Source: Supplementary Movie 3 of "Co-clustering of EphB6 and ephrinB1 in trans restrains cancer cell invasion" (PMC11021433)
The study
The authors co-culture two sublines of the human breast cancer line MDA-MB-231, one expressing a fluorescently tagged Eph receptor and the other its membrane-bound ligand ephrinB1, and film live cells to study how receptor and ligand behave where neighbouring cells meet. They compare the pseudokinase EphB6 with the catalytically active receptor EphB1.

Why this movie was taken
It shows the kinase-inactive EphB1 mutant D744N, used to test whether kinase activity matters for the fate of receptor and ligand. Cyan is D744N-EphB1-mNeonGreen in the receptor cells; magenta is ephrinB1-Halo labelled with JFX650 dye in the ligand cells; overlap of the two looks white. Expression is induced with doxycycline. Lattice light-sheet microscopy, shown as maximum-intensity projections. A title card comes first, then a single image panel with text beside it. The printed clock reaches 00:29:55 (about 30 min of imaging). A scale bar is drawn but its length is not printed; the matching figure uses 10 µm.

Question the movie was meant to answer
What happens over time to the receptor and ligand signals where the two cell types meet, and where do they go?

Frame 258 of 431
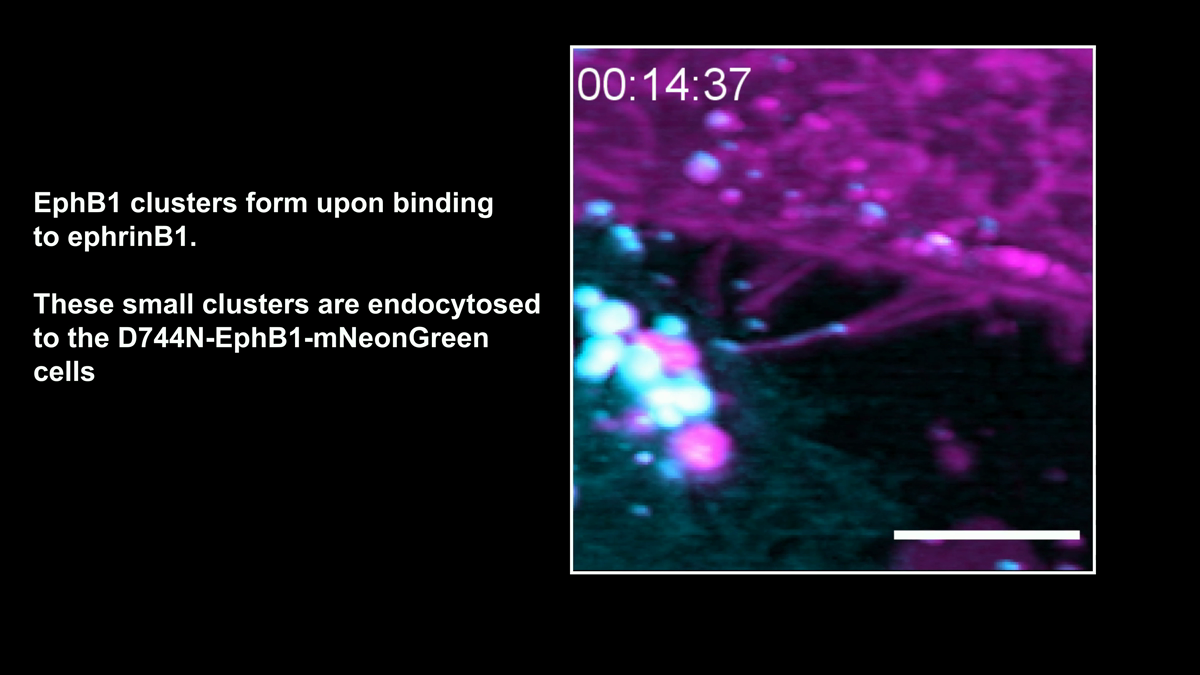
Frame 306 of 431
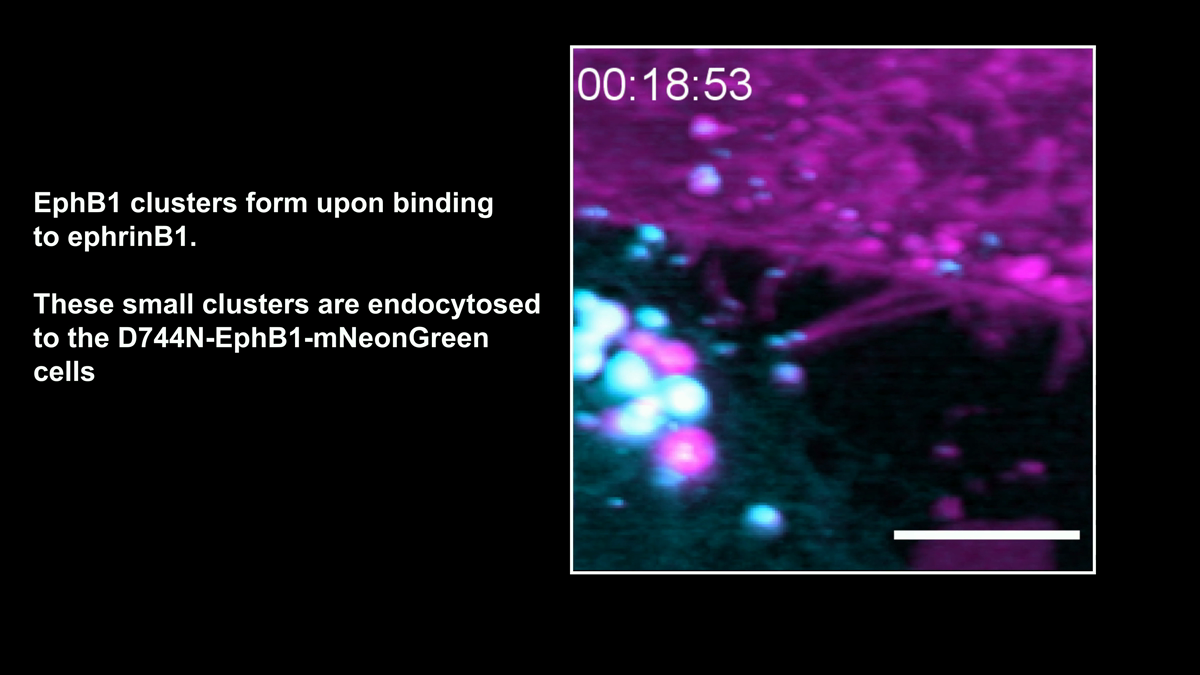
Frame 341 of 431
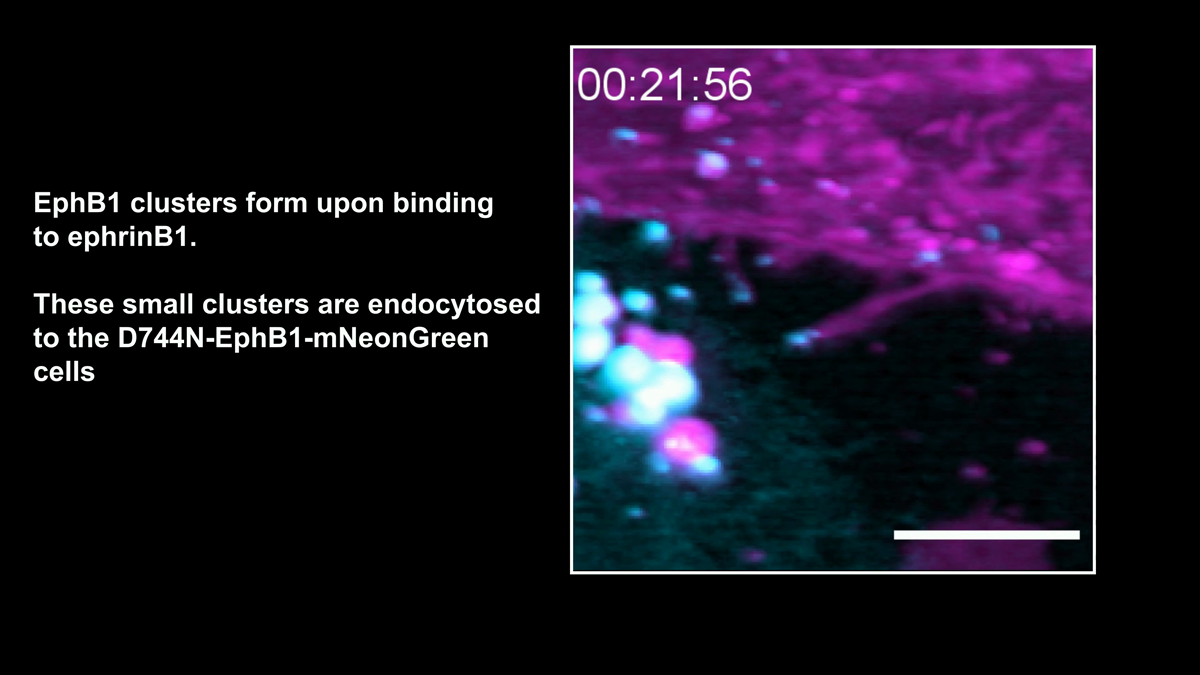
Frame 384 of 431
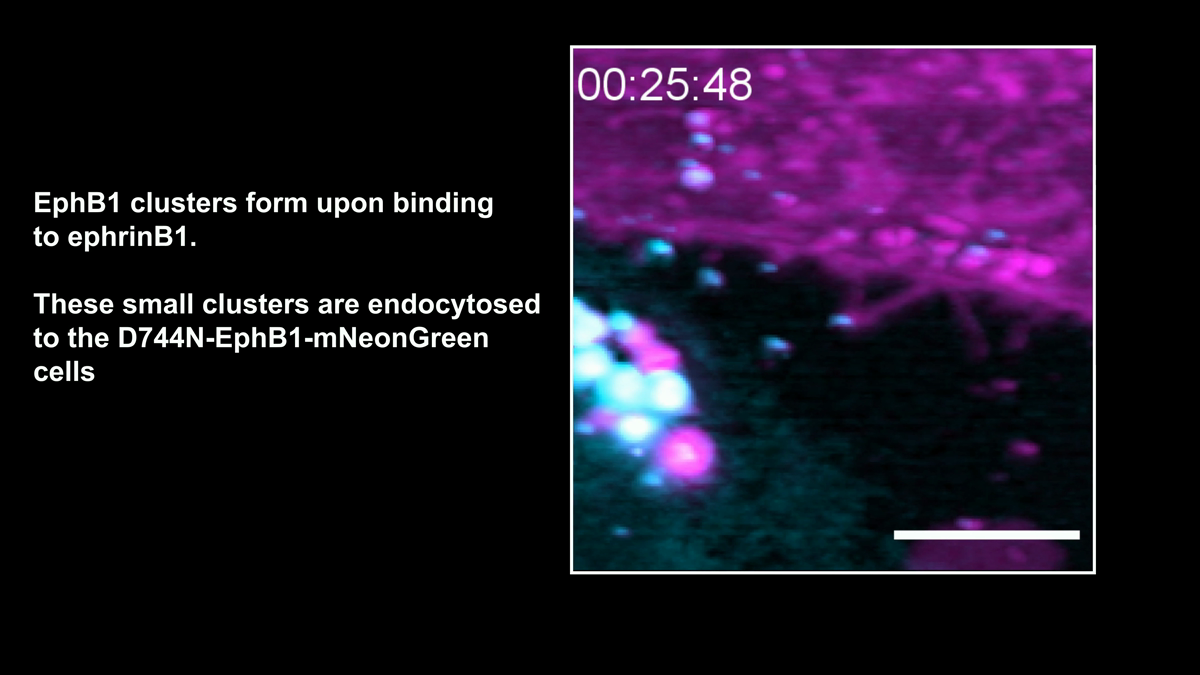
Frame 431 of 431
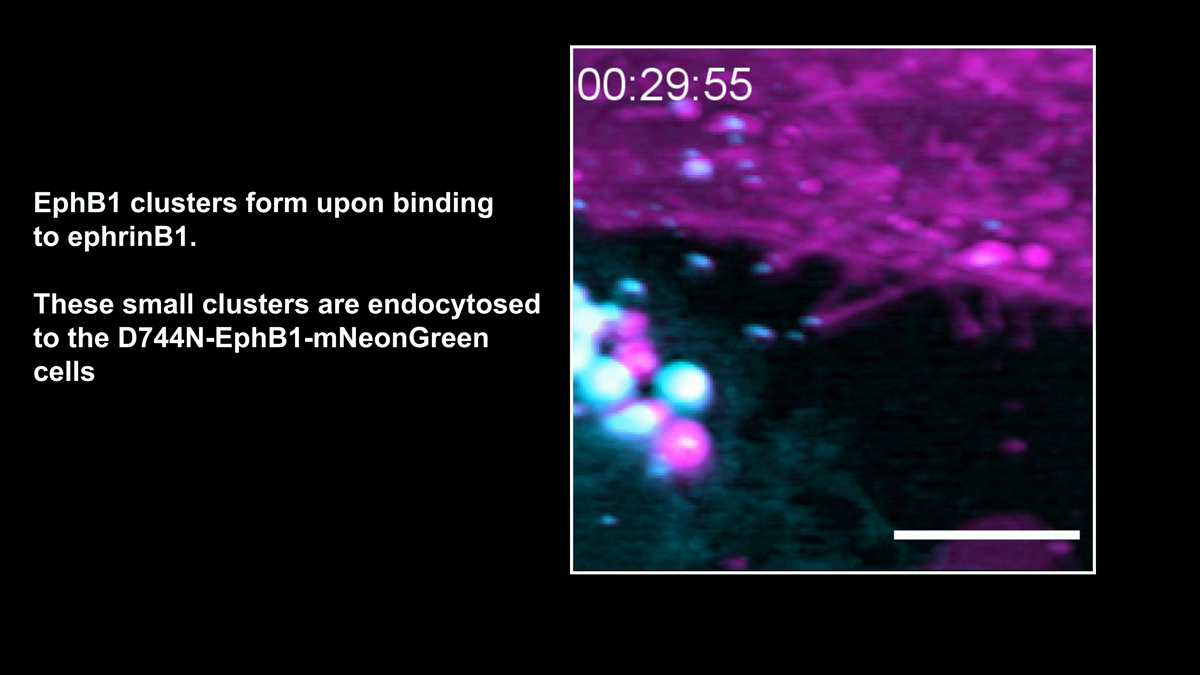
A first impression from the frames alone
Two abandoned receptor-ligand clusters drift together as a rigid pair. In frames: after both fibres have withdrawn or faded, the two clusters keep nearly the same spacing and orientation (roughly 5 µm apart if the bar is 10 µm) while both shift by a similar vector of a little over 1 µm in about 5.5 min. Their spacing was changing earlier (frames 345-357), while the shorter fibre was still attached or disappearing. Over the same interval the large bodies do not share this shift, and a large punctum over the ligand cell moves less. Inference: both clusters sit on one moving support, most simply the thin cortex or lamella of the receptor cell, rather than floating free or hanging from separate ligand threads. That would make them surface complexes handed over to the receptor cell but not yet engulfed, an intermediate the notes do not describe. A shared deforming matrix or partial stage drift could also explain it.

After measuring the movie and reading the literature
Two dropped clusters linger and barely drift together
Two receptor-ligand clusters left by a neighbour's fibres stay about 5 micrometres apart at the receptor cell's edge for minutes, but most of their shared shift came before the second was free, and what followed is too small to prove that one moving support carries them.

The decisive test came out against the strong claim. If one moving support carries both clusters, they should share their motion once both are free. After frame 387, when the second cluster is losing its fibre, A moves (-0.65, -0.20) µm and B (-0.37, -0.35) µm. Their net separation change ranks only 9th of 28 object pairs, and B's motion matches a ligand-cell punctum within 0.10 µm. After frame 405 hardly any drift is left, and relative to that punctum it reverses.

What is seen is more modest. Fibres from the ephrinB1 cell leave two clusters near the cell carrying kinase-inactive EphB1. Their spacing grows from 3.7 to 4.8 µm between frames 345 and 369, then stays near 5.0 µm. Across frames 369-431 both shift left by about 1.1 µm and up by 0.5-0.9 µm. Over eight-image intervals this pair is the steadiest of 28, in the whole window and after frames 387 and 405. The first reader's spacing and shift are therefore right. The statement that both fibres had gone is not: the shorter fibre is visible to at least frame 386.

Other measurements weaken a shared carrier. Whole-image jitter affects both axes. The size of the shift depends on the reference patch. A cluster at the ligand edge and a small body in the receptor cell also move left.

Where the clusters sit is better supported. In jitter-corrected averages the receptor outline passes through both, with a concave bay between them, and receptor signal beside them exceeds the bay, although halo may add to it. That bay does not retract, and nearby texture shows no matching flow. So the clusters probably lie at the receptor cell's margin; a flowing cortex is untested. A maximum projection without a surface probe cannot show whether they are still outside.

In the wild-type movie, 3 of 3 clusters followed after release moved inward singly within about 2 min, whereas mutant cluster A is still at the edge after 7.5 min. That hints at a delay, but with one field each it is no comparison.

The source paper reports slower uptake by the mutant, and Fig. 2b stops before these frames. Surface clusters before pinching off are known for EphB2 (PMC6781437). What remains is one pair lingering at the edge, with ordinary causes likely. A surface quencher and dwell times in mutant and wild-type cells would decide.

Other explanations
1. One moving cortex carries both (the first reader's mechanism). Fits short-lag steadiness; not supported by outline or texture, nor by net motion after release. About 20%.

2. Field or stage drift plus two nearly still clusters. After 405 the pair moves no more than other objects and follows L2. It cannot explain all of 369-387, when A and B move up-left and C moves left and down, nor big690 moving right. About 20%.

3. Shared matrix or substrate. No marker. About 7%.

4. Unseen ligand threads. A shows no red link after release. About 3%.

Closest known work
Nearest opened: PMC6781437 (passages). EphB2/ephrinB1 clusters form at the responder surface, then vesicles pinch off with Gulp1 and dynamin; surface and internalised clusters are separated by antibody. Same: a surface-cluster stage before uptake. Left as new here: only that, in one field, two kinase-inactive EphB1 clusters stayed near the edge after release at steady spacing.

PMC2518865 (passages): HPV-16 particles drift slowly on cells and are carried inward on protrusions by actin retrograde flow before entry. Same: surface cargo carried by cortex; there actin was tested, here not.

PMC5836524 (passages): clathrin and Eps15R in EphB2 trans-endocytosis; nothing on drift in the passages read.

PMC5299216 (abstract opening in search only): beads carried rearward on lamellipodia.

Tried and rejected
Retraction of the whole edge (outline did not retract). Texture flow (small, inconsistent vectors). Motion after full release as proof of one support (failed on net motion). Image-to-image correlations in x or y as proof (shared jitter). Residual correlations against a noisy reference. Tracks of D and E jumped to other objects and were dropped; C was used only from frame 369. Five searches about Eph uptake, cluster transport and retrograde flow found no closer paper (33 in all).

